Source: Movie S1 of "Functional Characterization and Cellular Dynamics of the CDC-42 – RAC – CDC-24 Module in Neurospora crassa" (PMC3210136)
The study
The authors examine two Rho-type GTPases, CDC-42 and RAC, and the exchange factor CDC-24 in the filamentous fungus Neurospora crassa. They use deletion and temperature-sensitive mutants, in vitro nucleotide exchange assays and live imaging of fluorescently tagged proteins to study their part in cell polarity and hyphal growth.

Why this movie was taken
It is part of the basic description of where each tagged protein is found in mature hyphae; companion movies show RAC and CDC-24. The strain carries CDC-42 tagged at its N-terminus with YFP, expressed from the Aspergillus nidulans gpdA promoter in a cdc-42 deletion background. No drug treatment is indicated for this movie. Single panel, one fluorescence channel: yellow is YFP-CDC-42. Living hypha imaged by laser scanning confocal microscopy (100x oil objective, inverted agar block method). Scale bar 10 µm. No clock is printed, and the frame interval and total duration are not stated.

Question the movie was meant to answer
Where is YFP-CDC-42 in a mature hypha, and does its distribution change over time?

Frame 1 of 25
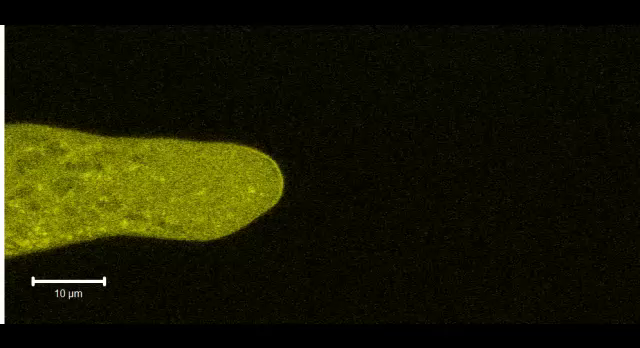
A Neurospora hypha grows only at its tip, where secretory vesicles, gathered in most growing hyphae by the Spitzenkörper, deliver membrane and wall-building enzymes while turgor pushes the dome outward. CDC-42 is a molecular switch that helps choose that site. Its exchange factor CDC-24 loads it with GTP, and Rho GTPases of this kind generally hold to membranes by a lipid tail, while GDI proteins keep an inactive reserve in the cytosol. Active CDC-42 is thought to guide actin and exocytosis. The movie asks where YFP-CDC-42 sits in a mature hypha and whether that place holds over time.

Here most YFP-CDC-42 appears to be in the cytoplasmic pool, which fills this roughly 14 µm wide tip; the gpdA promoter may enlarge that pool. A smaller fraction lines the plasma membrane as a thin rim over the apical dome, clearest from the pole around one shoulder and weaker along the slanted opposite flank. That asymmetry may mark the side favoured for growth, though one frame cannot show growth. No distinct Spitzenkörper-like accumulation stands out. Farther back, organelles, probably nuclei or vacuoles, exclude the protein as dark patches, and bright puncta could be endomembranes carrying it. The foremost cytoplasm is more uniform.

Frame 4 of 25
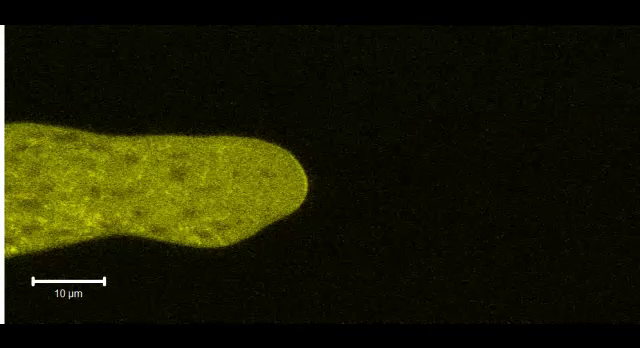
The hypha is growing from its apex, and YFP-CDC-42 travels with the expanding dome. The tip advances about 3.4 µm while the narrower neck behind stays in place. Most of this, about 2.3 µm, comes in the first step as a tapered extension through the pole and the slanted flank; the tip then slows, its other shoulder fills, and the apical region ends roughly 1.5 µm wider. If frames are evenly spaced, this resembles the pulsed growth known in other hyphae, in which exocytosis and wall yielding fluctuate, but one surge is weak evidence.

The CDC-42 rim is faint and unsteady. It strengthens at the pole during the tapered step, reaching the shoulder that fills next, almost disappears in the following frame, and returns weakly at the pole by the end. The weakly labelled slanted flank therefore grew in the first step, so the asymmetry of the opening frame did not predict where the wall would expand. Keeping any rim on newly added membrane probably requires continued recruitment, local activation or vesicle delivery.

The foremost cytoplasm is no longer uniform: organelles excluding YFP-CDC-42 now appear there, probably carried forward by bulk flow and motors, though a focus shift could contribute.

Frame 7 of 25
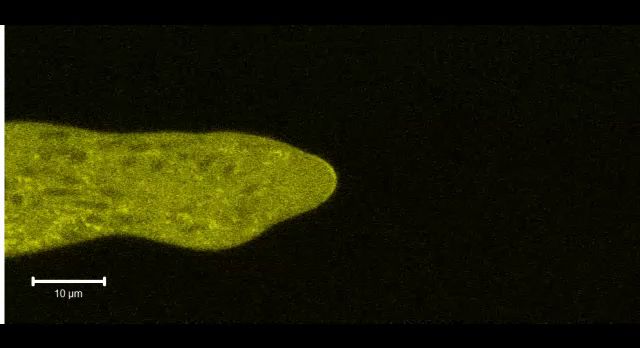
The hypha has left its slow, rounded phase and is extending again through a narrower growth zone. The slow phase lasts one more step (about 0.5 µm), then the tip gains roughly 1.5 and 1.9 µm, while the broad bulge behind it keeps its place and widens by only about 1 µm more. One slow interval between two faster ones is compatible with pulsed growth, if frames are evenly spaced, but does not show a repeating cycle.

YFP-CDC-42 narrows its membrane domain along with the tip. Its rim covers the pole and shoulder and is strongest in the slow step, just before growth speeds up; it then weakens and shrinks onto the small new dome as the shoulder turns into a tapering flank. Within each frame the rim now lies where the membrane expands most, so it marks the active growth zone rather than a fixed side, although its strength does not follow speed. CDC-42 may focus vesicle delivery there, or simply follow it; the movie cannot separate these.

The foremost cytoplasm is uniform again, probably because the tip has outrun the organelles that exclude CDC-42, although a focus shift remains possible.

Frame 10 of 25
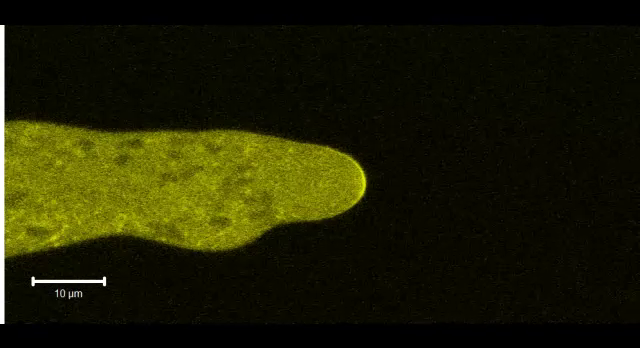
The hypha settles into building a new tube, about 10 µm wide with nearly parallel sides, on the end of the old bulge. The tip advances about 4 µm in unequal steps (roughly 1.9, 0.8 and 1.4 µm), so growth slows without stopping. The bulge and its indented flank now stay put, as expected if older wall has stiffened, probably by cross-linking, and only the apex still yields to turgor.

YFP-CDC-42 builds its first strong apical crescent. The rim is still faint after the first, fastest step, strengthens through the slower step, and by the end is nearly 1.6 times as bright as the cytoplasm at the pole, against about 1.2 before, fading evenly along both flanks. The cytoplasmic signal is unchanged and the hyphal edges are equally sharp throughout, so this is probably recruitment from the existing pool rather than new protein or a focus change. Membrane CDC-42 does not simply track speed here; it builds up while growth is slow, perhaps as the growth axis becomes established. Its more symmetric cap fits a better-centred axis.

Organelles that exclude CDC-42 remain behind a uniform apical zone roughly 13 µm long, so this zonation lasts across several frames, and no Spitzenkörper-like spot appears.

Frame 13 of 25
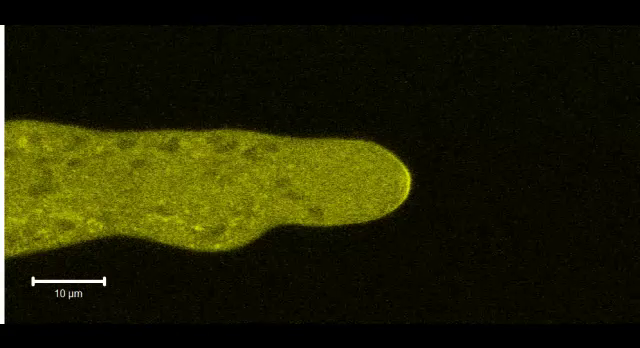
The hypha has shifted to steady elongation: the tip gains about 2 µm in each of three steps, roughly 6 µm in all, with no slow phase. That weakens the case for a regular growth pulse; the earlier unevenness may instead belong to a period of reshaping before the growth axis settled. The new tube also widens by about 1 µm, to nearly 12 µm, suggesting that wall yields around the apical shoulders as well as at the pole, while the old bulge stays fixed.

YFP-CDC-42 keeps its apical crescent throughout, at about one and a half times the cytoplasmic signal near the pole and fading along the flanks. Holding it there as the membrane advances probably needs continuous delivery or local recruitment, balanced by removal or inactivation behind. In the middle of the interval a diffuse glow also extends about 2 µm into the cytoplasm behind the pole, where a Spitzenkörper would sit, and then fades. It could be CDC-42 on gathered vesicles, but dome membrane above or below the focal plane would look similar.

The foremost organelles that exclude CDC-42 now enter the base of the tube and trail the tip by a nearly constant 13 to 14 µm. The cytoplasm and its organelles therefore keep pace with growth, probably through bulk flow and motors, preserving the uniform apical zone.

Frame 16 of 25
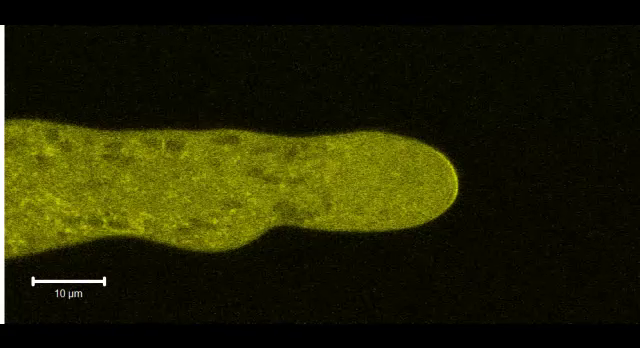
The hypha keeps extending steadily and is now also growing a broader apex. The tip gains about 6.5 µm in steps of roughly 2 to 2.5 µm, while the new tube widens from about 12 to nearly 14 µm behind the dome and its base stays narrower as a shallow neck. With tip speed nearly unchanged, the hypha must be adding more surface per step, probably by spreading exocytosis and wall yielding across a wider apical area.

YFP-CDC-42 keeps its crescent on the advancing membrane. In the last frame the crescent becomes thinner and fainter at the pole but reaches farther around one shoulder, so that it leans to that side. Its total signal falls only a little over the interval, so redistribution of a limited membrane pool over a broader arc could explain the fading. Bleaching is too slow to account for it, as the cytoplasm dims by only a few percent.

The organelles that exclude CDC-42 now lag: the foremost clear ones sit near the neck, about 17 to 18 µm behind the tip. The uniform apical zone is therefore less fixed in length than the last note suggested.

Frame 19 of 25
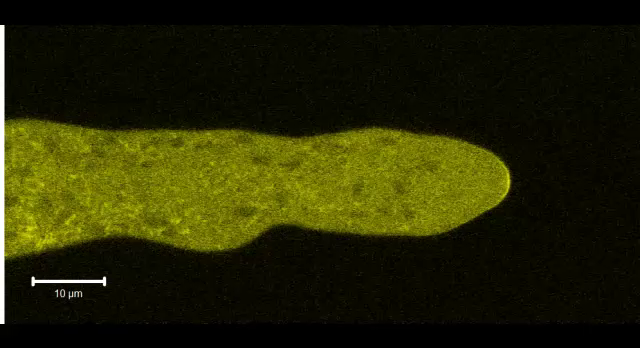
The hypha is narrowing its growth zone again while its tip keeps a steady pace, gaining about 7 µm in steps of 2.3 to 2.5 µm. In the first step the pole also swings about 0.8 µm toward the shoulder where the CDC-42 crescent had been leaning, as expected if CDC-42 helps aim growth, although one turn is only suggestive. The broad apex of the last note stays behind as a new swelling, nearly 15 µm wide, and a tapered dome extends from it. Swelling and narrowing therefore recur with little change in tip speed, so what varies is probably how widely exocytosis and wall yielding spread around the pole.

YFP-CDC-42 contracts with the growth zone. Its crescent is bright at the pole again after one step, though diffuse, and then becomes sharper and shorter, weakening along the tapering flanks. Recovery at the pole rules out bleaching as the main cause of the earlier fading. The total crescent signal falls as it shortens, however, so CDC-42 is leaving the flanks rather than simply being concentrated at the pole.

Organelles that exclude CDC-42 enter the new swelling: one appears about 11 µm behind the tip within the first step, others join it, and the foremost stay 10 to 11 µm behind. They have probably caught up by motor-driven movement or cytoplasmic flow, unless some simply entered the focal plane.

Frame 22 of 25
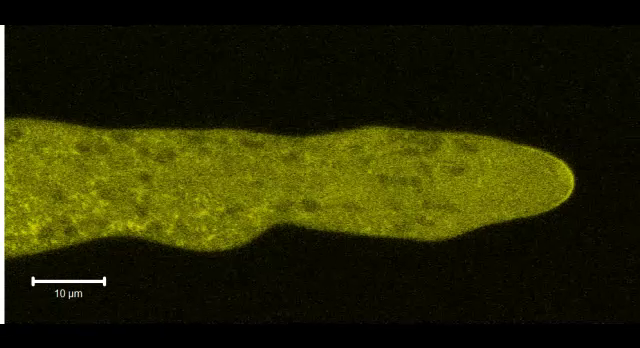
The hypha is now putting more of its growth into length: the tip gains nearly 9 µm in steps of about 3, 2.6 and 3.2 µm, faster than the 2.3 to 2.5 µm before, if frames are evenly spaced. It does so through a slimmer, tapered apex, roughly 9 µm across some 5 µm behind the pole. The front of the swelling still fills out on both sides, by less than 1 µm each, so most yielding is in the new dome but the wall about 10 µm behind the pole has not stiffened completely.

YFP-CDC-42 stays on that dome, but its crescent softens after the first step, sharpens at the pole after the slower second, then extends around both shoulders, farther on one than the other. Because the dome is slim throughout, a limited pool spread over more surface cannot alone explain crescent strength; recruitment, turnover or focus must also vary.

Organelles that exclude CDC-42 advance into the swelling but fall behind the tip, lengthening the uniform apical zone from about 11 to 14–15 µm.

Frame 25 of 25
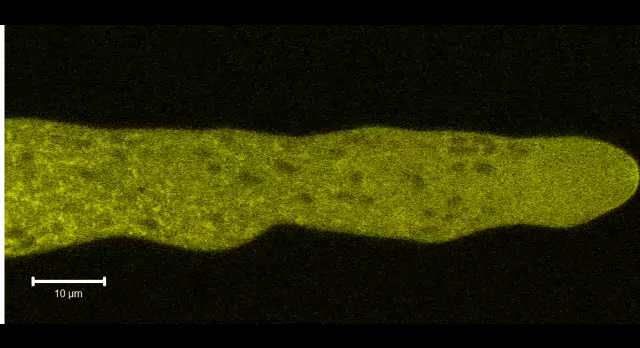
The hypha is beginning another swelling while elongating quickly: the tip gains nearly 9 µm in steps of about 2.7, 3.2 and 3 µm. The slim dome rounds out and its shoulders fill to about 12 µm across, leaving a shallow neck at its base, while older contours stay nearly fixed. Wall yielding has therefore spread to the shoulders again without slowing the tip, probably because exocytosis covers a wider area.

YFP-CDC-42 does not follow the widening evenly. Its crescent first shortens from both shoulders toward the pole. It then brightens there and becomes diffuse, with a glow reaching about 2 µm into the cytoplasm behind the pole, as seen briefly once before; this could be vesicles gathered where a Spitzenkörper sits, or out-of-focus dome membrane. It ends thin and weak, with both flanks nearly unlabelled. Lateral expansion may need little CDC-42 at the membrane, but the tip has just reached the edge of the field, so the last rim is less certain.

The organelles excluding CDC-42 nearly keep pace, the foremost entering the new neck about 16 µm behind the tip.

Over the movie, CDC-42 remains mostly cytoplasmic, with a membrane cap that is faint during the early slow growth, strong once steady elongation begins, and variable in breadth afterwards; no lasting Spitzenkörper-like spot forms.

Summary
A Neurospora hypha grows by inserting membrane and wall at its apex while turgor pushes the yielding dome outward and older wall holds its shape. CDC-42 is thought to help direct this exocytosis. No clock or frame interval is given, so times are frame numbers. The tip advanced about 49 µm from frame 1 to 25, when it reached the edge of the field. Early growth was slow and uneven: the dome rounded out by frame 4, then narrowed by frame 7. A strong CDC-42 crescent formed at frames 9 to 10, and from then on growth was sustained, rising from about 2 µm per frame to about 3. The new tube swelled by 16, tapered by 19, lengthened faster by 22 and rounded again by 25. Swellings stayed where they formed, filling out slightly before they set, and so record where wall had yielded sideways. Most YFP-CDC-42 remained cytoplasmic, while a smaller membrane fraction formed an apical cap that travelled with the tip, so it must be continually renewed or relocated. Organelles that exclude the protein followed, usually leaving a more uniform apical zone.

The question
YFP-CDC-42 lies mainly in the cytoplasm, with a membrane crescent at the apex, in keeping with its reported place at the apical dome of mature hyphae (PMC5133687). Its position persists but its strength changes: the rim is only about 1.1 to 1.35 times the cytoplasm in frames 1 to 8, reaches nearly 1.6 by frame 10, thins and leans to one shoulder in 16, shortens to the pole by 19 and is weak in 25. There is no lasting Spitzenkörper-like spot, only a diffuse glow behind the pole, clearest in frames 12 and 24. The movie answers location clearly and change over time partly. Hyphal edges stay about equally sharp, so general focus drift does not explain the early rise, but small focus changes can alter a thin rim later, and without a clock rates are unknown. The gpdA promoter may enlarge the cytoplasmic pool, and the signal does not distinguish GTP-bound from GDP-bound CDC-42.

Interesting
First, the crescent strengthens just as uneven growth gives way to sustained elongation. Recruiting CDC-42 to the pole may establish the growth axis, or both may reflect recovery from a disturbance such as mounting. In regenerating and young Neurospora tips, apical organization also changes as elongation speeds up (PMC12387980). The rise is clear; its cause is not, from one hypha. After frame 10 crescent strength no longer rises with speed. Timed imaging with a vesicle marker, an active-CDC-42 reporter and photobleaching recovery would help.

Second, the hypha alternates swelling with narrowing without stopping. Exocytosis may periodically spread and refocus around the pole. A rhythm is not shown, but the hypha in the companion branching movie of YFP-CDC-42 is also beaded, while the one in the YFP-RAC movie is nearly straight, so expression level or strain could contribute. Wild-type and native-promoter strains would test this.

Third, the organelle-poor apical zone, once the new tube has formed, varies between about 10 and 18 µm, suggesting that organelle transport and tip growth are loosely coupled. Confidence is moderate, as single planes can miss organelles. Nuclear and vacuolar markers, plus microtubule disruption, would identify the organelles and their transport.

